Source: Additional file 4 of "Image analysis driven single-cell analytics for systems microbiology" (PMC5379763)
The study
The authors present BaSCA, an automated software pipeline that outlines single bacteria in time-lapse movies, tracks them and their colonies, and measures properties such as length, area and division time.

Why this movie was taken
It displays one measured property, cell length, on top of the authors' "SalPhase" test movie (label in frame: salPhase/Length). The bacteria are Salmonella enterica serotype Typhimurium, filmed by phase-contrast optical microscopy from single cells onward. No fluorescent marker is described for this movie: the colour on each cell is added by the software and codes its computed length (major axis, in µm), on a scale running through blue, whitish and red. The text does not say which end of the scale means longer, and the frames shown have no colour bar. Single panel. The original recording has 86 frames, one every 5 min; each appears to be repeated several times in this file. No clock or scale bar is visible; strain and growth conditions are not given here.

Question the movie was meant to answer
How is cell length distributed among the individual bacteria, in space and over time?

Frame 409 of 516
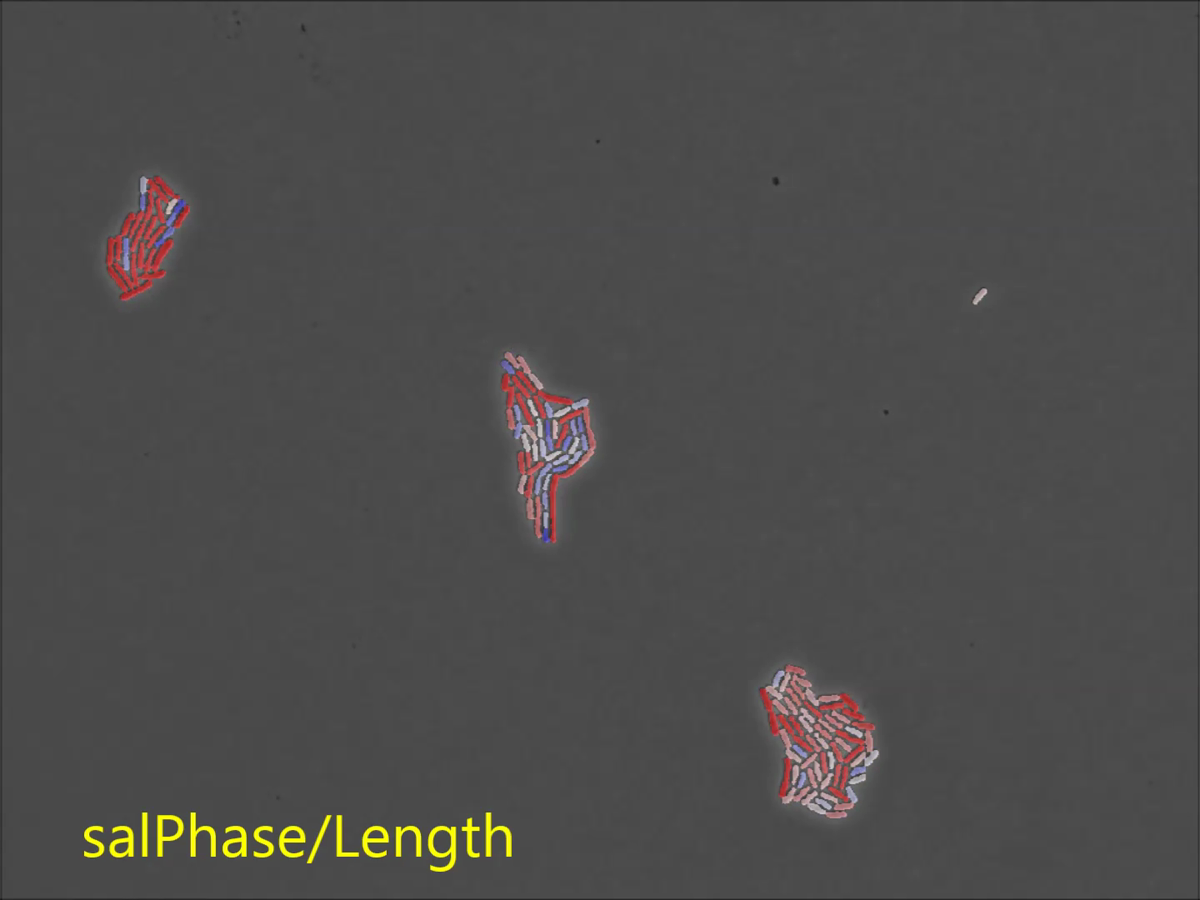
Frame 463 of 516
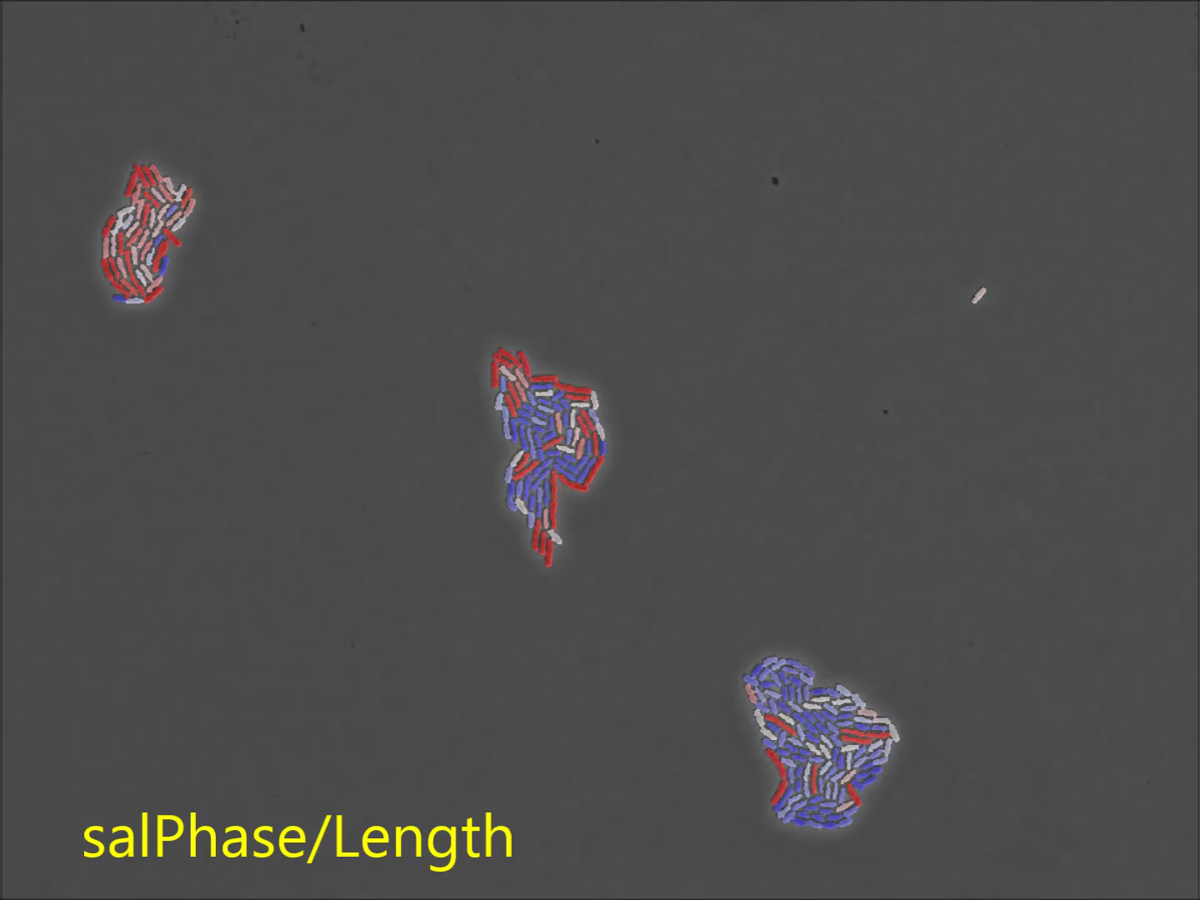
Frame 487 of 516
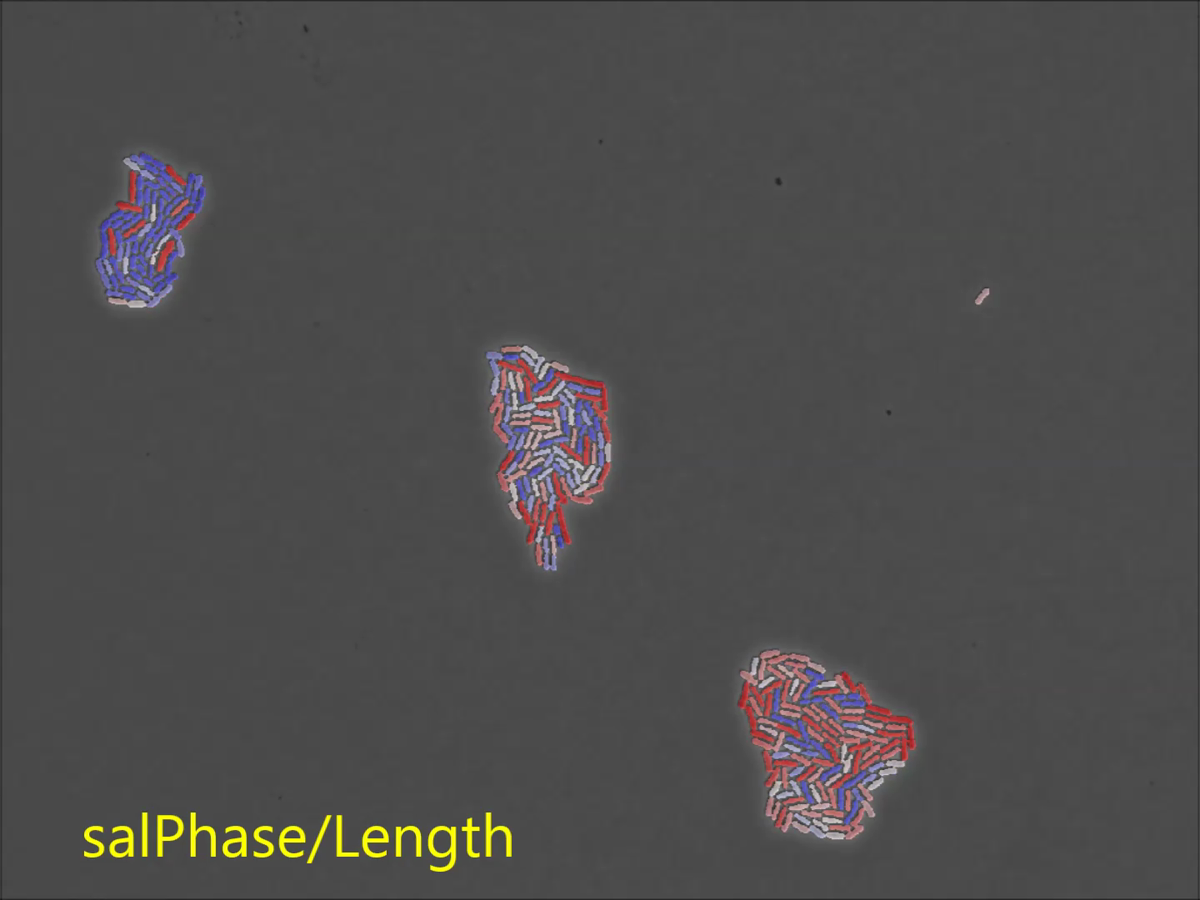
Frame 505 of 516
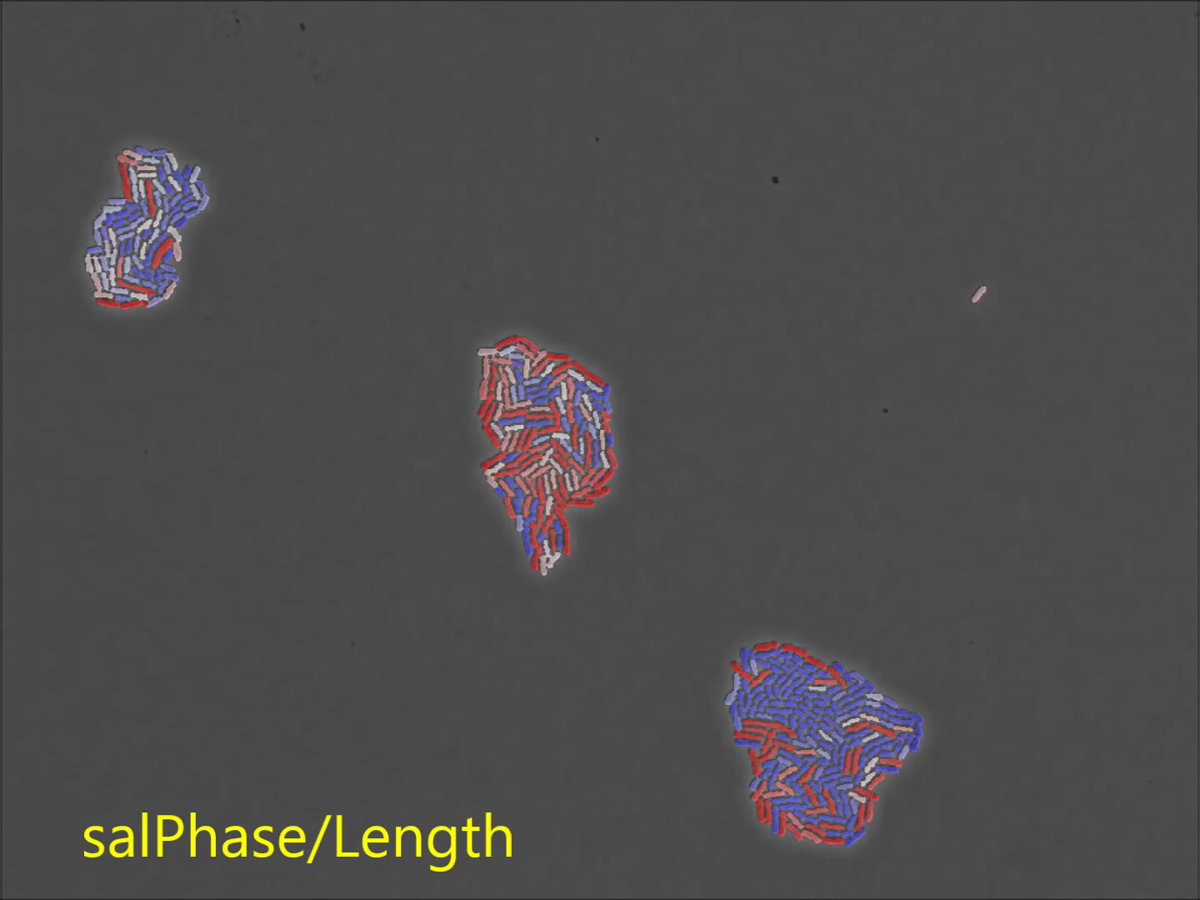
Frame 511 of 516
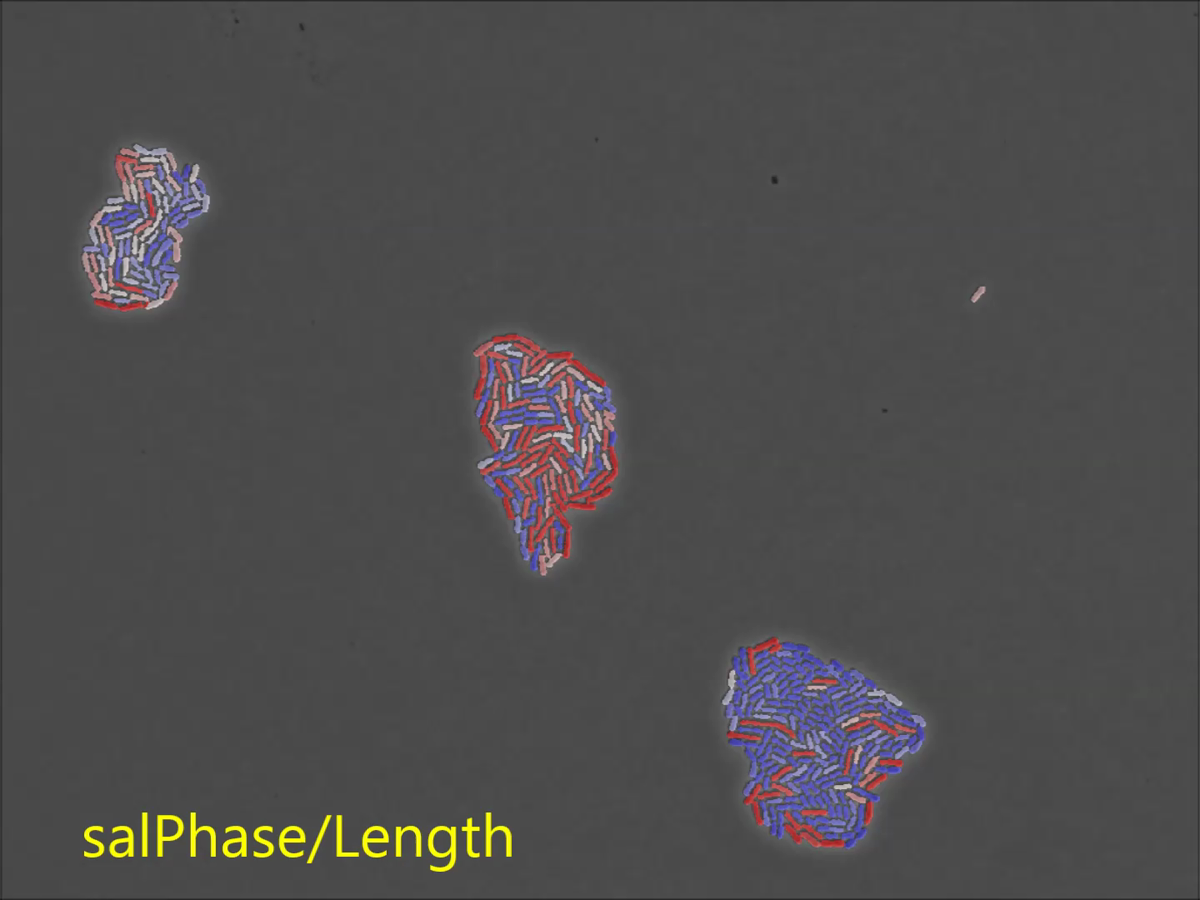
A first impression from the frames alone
All three separate colonies nearly stop expanding together, then recover. Seen: colony outlines change little between about frames 423 and 452, then expand clearly again by frame 481. The notes estimate area growth falling from about 0.9 to about 0.2 per hour near 355-365 min. Inference: colonies differing severalfold in size slow at the same moment, so local crowding or starvation is a poor explanation. A brief field-wide change in temperature, medium, light or oxygen fits better. The background describes no perturbation. An irregular frame interval could mimic the slowdown, but that would also compress the divisions recorded in those frames, and divisions continue there.

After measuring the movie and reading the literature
Colonies stop growing together; two keep dividing
Three of three growing Salmonella colonies in one field all nearly stop enlarging at the same 5-minute step and regain speed within about half an hour, while the two larger ones keep dividing at a normal rate; most colonies in the one other recording pause too, 2.4 hours earlier, for a cause that was not tested.

First, what cannot be tested here: there are no time stamps, temperature logs, oxygen or nutrient readings, and no series of inoculum densities. The cause is therefore inference.

The pause itself is real. On the unpainted recording, three of three growing Salmonella colonies expand at 0.85-0.94 per hour until original frame 71, at 0.20-0.26 in frames 72-76, and at 0.77-0.83 after frame 79. All three drop below half speed at the same 5-minute step and stay there for the same four steps; they regain speed within two frames of each other. No other 5-frame window in originals 26-72 falls below 0.60. The non-growing fourth cell keeps its area, background is flat, sharpness does not jump, and no images are repeated.

Two of the three colonies go on dividing. In colony 3 the tracked generation turns over almost completely in frames 72-78 while area grows 21%, about one division per hour, matching the paper's count rate; colony 2 behaves alike. Cells in colony 3 become visibly short. Colony 1, which had just divided, hardly divides in the window, so it neither supports nor refutes uncoupling. Normal division in two colonies argues against a shortened frame interval, and fits a temperature drop poorly (established knowledge).

Multi-SalPhase also pauses, 145 min earlier: 11 of 13 regions fall below half speed, median 1.00, 0.33, then 0.75 per hour. Division there was seen in one colony but not counted. SalPhase then held one-twelfth of that biomass and grew normally. At onset the fields held 30,900 and 42,900 px. That match is only suggestive: a random start would do as well 24% of the time. Colony size does not set the pause, since SalPhase colonies crossed the same sizes without slowing.

My reading, at about 0.55, is that colonies jointly run down something in the pad and pass through a short downshift lag. An outside disturbance remains possible at about 0.33. The reader was right that the cause is field-wide; shared starvation was set aside too early.

The paper does not report the pause in the text read or in Figs 10 and 12-17. These plot fits, pooled distributions, single frames or trees, not growth rate against time. The nearest opened work is an imposed glucose-to-lactose shift in E. coli microcolonies, with a similar lag. What remains new is an undescribed, unforced case in two published recordings. Decisive tests: vary inoculum density at fixed time, and read glucose or oxygen in the pad.

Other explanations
1. External disturbance (temperature, stage, light, refocus). For: one-step, field-wide onset; not excluded, as no logs exist. Against: it occurs in both recordings 145 min apart; background flat and sharpness shows no jump in SalPhase; from established knowledge a temperature drop should slow division too, but 2 of 3 colonies divide normally. About 0.33. 2. Irregular frame intervals. Against: normal division per nominal hour in 2 of 3 colonies; graded recovery. Colony 1 alone could not exclude it. About 0.03. 3. Segmentation, focus or overlay artefact. Against: independent mask on raw images, 3 of 3 colonies, flat fourth cell, visible shortening of cells in colony 3. About 0.02. 4. Growth into the third dimension. Against: colonies of very different size slow together, then expand again. About 0.02. 5. Osmotic or drying shift: untested. About 0.05.

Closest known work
Nearest: PMC3640066 (opened by passages). E. coli microcolonies switched from glucose to lactose grow fast, lag about 20 min, then resume slightly slower (about 1 to 0.8 doublings per h). Same: microcolony-level pause of similar length and a slightly lower later rate. Differs: imposed switch, E. coli, cell-to-cell variable recovery. PMC9884231 (opened by passages): imposed downshift arrests batch E. coli at once, about 50 min lag. PMC8557071 (opened by passages): same group re-analyses Multi-SalPhase; falling birth length by generation, multimodal division times, no pause in passages read. PMC3073907 (abstract only): oxygen declines under sealed pads. Classical shift-down work is recalled, not checked. Left as new: an undescribed, simultaneous pause in two published Salmonella recordings with continued division in 2 of 3 SalPhase colonies.

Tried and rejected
Against or weak: colony 1 barely divides in the window; recovery differs by up to two frames between colonies; 2 of 13 Multi regions do not fall below half; one region (-0.32) and others jump through segmentation slips; one region's later rate is 0.31 and another's rises above its earlier one; the biomass match has a 24% chance level, replacing my earlier 15% guess. Division during the Multi pause was checked only by eye in one colony: some cells split in file frames 257-281, not counted. My difference-of-Gaussians count merged cells (colony 3: 42 -> 99 objects, 72-78; colony 1: 27 -> 36), so it is a rough check. Failed and discarded: counts from fused generation masks, first Multi masks, first tracker, a mask filled from the frame border (Multi part and totals of). Frame duplication and overlay change were tested and rejected, as was a focus jump in SalPhase.

